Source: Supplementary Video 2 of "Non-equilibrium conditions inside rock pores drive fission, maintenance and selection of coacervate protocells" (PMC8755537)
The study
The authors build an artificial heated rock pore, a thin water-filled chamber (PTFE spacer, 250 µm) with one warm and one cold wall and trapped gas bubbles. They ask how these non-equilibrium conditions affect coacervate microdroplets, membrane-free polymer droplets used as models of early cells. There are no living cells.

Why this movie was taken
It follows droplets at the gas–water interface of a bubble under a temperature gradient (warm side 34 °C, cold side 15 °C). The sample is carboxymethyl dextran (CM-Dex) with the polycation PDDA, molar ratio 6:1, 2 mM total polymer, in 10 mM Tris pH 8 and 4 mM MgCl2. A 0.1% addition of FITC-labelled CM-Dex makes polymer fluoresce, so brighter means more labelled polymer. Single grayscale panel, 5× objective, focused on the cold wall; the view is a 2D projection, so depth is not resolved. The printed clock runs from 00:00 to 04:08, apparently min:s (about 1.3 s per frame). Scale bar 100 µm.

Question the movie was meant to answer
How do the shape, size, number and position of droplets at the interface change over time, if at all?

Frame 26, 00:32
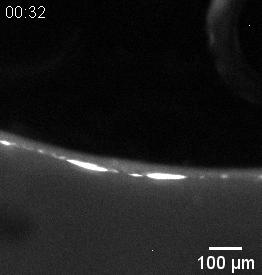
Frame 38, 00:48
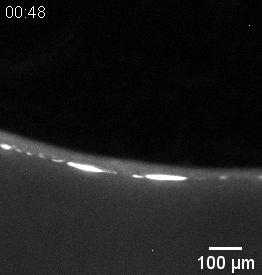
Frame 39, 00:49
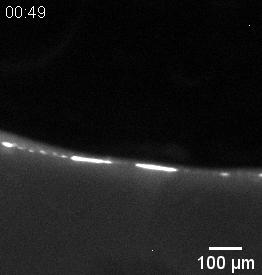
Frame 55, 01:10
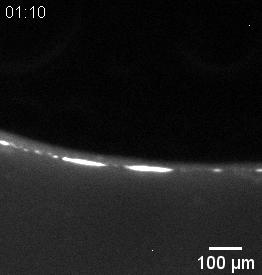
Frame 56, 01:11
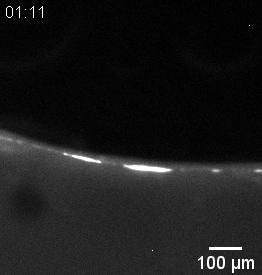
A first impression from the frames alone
Compact dark parcels appear far out in the bulk within one frame of a jump. Seen: round dark patches about 100 µm wide appear about 170 to over 300 µm from the line in the same frame as a jump. They then fade, and where tracked move away at only a few µm per second. Their compact shape and the clear water left between patch and meniscus do not look like a spreading plume. Established knowledge: a drop coalescing with a liquid can launch a vortex ring or jet that carries its contents far as a compact parcel. Inference: each merging condensate drop may fire a polymer-poor vortex parcel into the pore, stopped within a second by the narrow chamber. This would be a fast mixing route unlike diffusion or slow convection.

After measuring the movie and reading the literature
Falling condensed water shoots into the pore
Round dark patches that suddenly appear about 80-250 µm inside the liquid are real parcels of polymer-poor water, most likely condensed drops falling back in, which the authors already draw and label as 'water precipitation'.

In this heated pore, water leaves the warm side of a gas bubble, condenses on the cold wall and falls back into the polymer solution. The first reader saw compact dark patches appear in the liquid when the contact line jumps and proposed that each merging drop fires a vortex parcel.

What could not be tested comes first. The movie has one frame per 1.3 s, no tracer and no depth, so no vortex is resolved in Video 2, and arrest by the chamber is untested. A volume balance between line advance and missing fluorescence failed to close.

The patches themselves are real: eleven in 192 frames. Ten lie fully or mostly in view, 81-248 µm from the bright rim. Between rim and patch the brightness recovers by at least 80% in 9 of 11. All 10 usable patches widen while they fade, and all 7 tracked ones drift slowly downward. A local line shift accompanies 9 of 11, against 14 of 178 other frames, so the link is strong but neither every patch nor every jump obeys it.

The best explanation is polymer-poor condensate entering quickly and then mixing. Fading and widening argue against a shadow. In Video 3, two fixed blobs keep their contrast through an incoming dark dome, although a test with smaller, mobile spots was uninformative or adverse. Videos 3 and 4 show dark water entering, once as a stem with a mushroom head, but attached to the line; neither clearly shows a detached patch. Video 1 does not show it well. A depth-projection effect could still make a patch look detached.

The source paper already holds the idea. Figure 1 draws a jet ending in paired vortices over a dark plume. Figure 4b labels dark water 'Precipitate' and speaks of fast mixing. Supplementary Figure 6b labels a detached dark patch in the same way, and Supplementary Figure 7 shows this experiment with such patches. Vortex rings from drops entering a pool at low or zero speed are known, and dew precipitation in such chambers is reported elsewhere.

So the observation stands, the interpretation is right in outline but untested in its specific parts, and the claim of a new mixing route does not survive. What is left is a small set of numbers for eleven parcels in one experiment.

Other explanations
1. Out-of-focus drop or shadow on a wall (3%). Predicts dimming of everything behind it and a lasting edge. Against: fading and widening 10 of 10; in Video 3 two large fixed blobs keep their contrast through the dark dome (32 to 30 and 34 to 33 grey levels) while background halves. Not supporting me: small-spot test failed (Video 3 small spots 18.8 to 0.9 in dark, 22.2 to 11.6 in lit; Video 4 fell equally in both); small particles move, so it cannot discriminate. Neither was possible on Video 2 patches.
2. Gas microbubble (1%): predicts sharp rim and rise; 7 of 7 drift downward.
3. Slow plume (10-15% as carrier in Video 2): predicts continuity with the line. Against: gap 9 of 11. For: incomplete gap in 142 and 116; attached plumes in Videos 3 and 4.
4. Parcel entering elsewhere in depth, or from outside view, so that the apparent gap is projection (15%): fits frame 142 and the loose match of jump and patch position (r = 0.47, p = 0.21); not excluded.
5. Imaging or compression artefact (<1%): null discs quiet, no repeated frames.

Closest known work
Nearest: PMC8755537, the source (opened): same process, drawn with vortices and labelled. Left as new: only numbers for 11 small parcels.
PMC4569801 (opened, passages): vortex rings from drops entering a pool, forming when impact speed is low or zero; its references include rings from just-coalescing drops (Shankar & Kumar 1995, Dooley 1997; not opened). Differs: ~1.9 mm drops, open pool.
PMC10023712 (opened, passages): dew droplets precipitating in the same kind of chamber, with salt and pH swings; no parcel described there.
PMC12240584 (opened, passages): steady vortex under an air-water interface from gas flow, traced with beads, ~1 mm/s; a different driver, and it credits dew cycles to Ianeselli 2019 and Salditt 2023.
PMC10673007 (search hit only): confined drop coalescence.
Source refs 27 and 28 could not be opened.

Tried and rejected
Volume balance: swept volumes 0.46 and 0.58 nL against 0.91 and 0.99 nL missing (frames 56, 86), worse elsewhere, even negative at 142. Distance against jump size: none. Jump x against patch x: r = 0.47, p = 0.21; gas-side brightening against patch x: r = 0.71, p = 0.03, but the brightening is contaminated in late frames. Diffusion coefficient: 34-345 µm²/s, and differs between fit windows, so not used. Small-spot test: uninformative or adverse. Frame 116 first measured at a wrong centre; redone. Automated calls in Video 1 mostly follow moving rim droplets; the Video 4 list was cut off, so that movie rests on inspected frames.

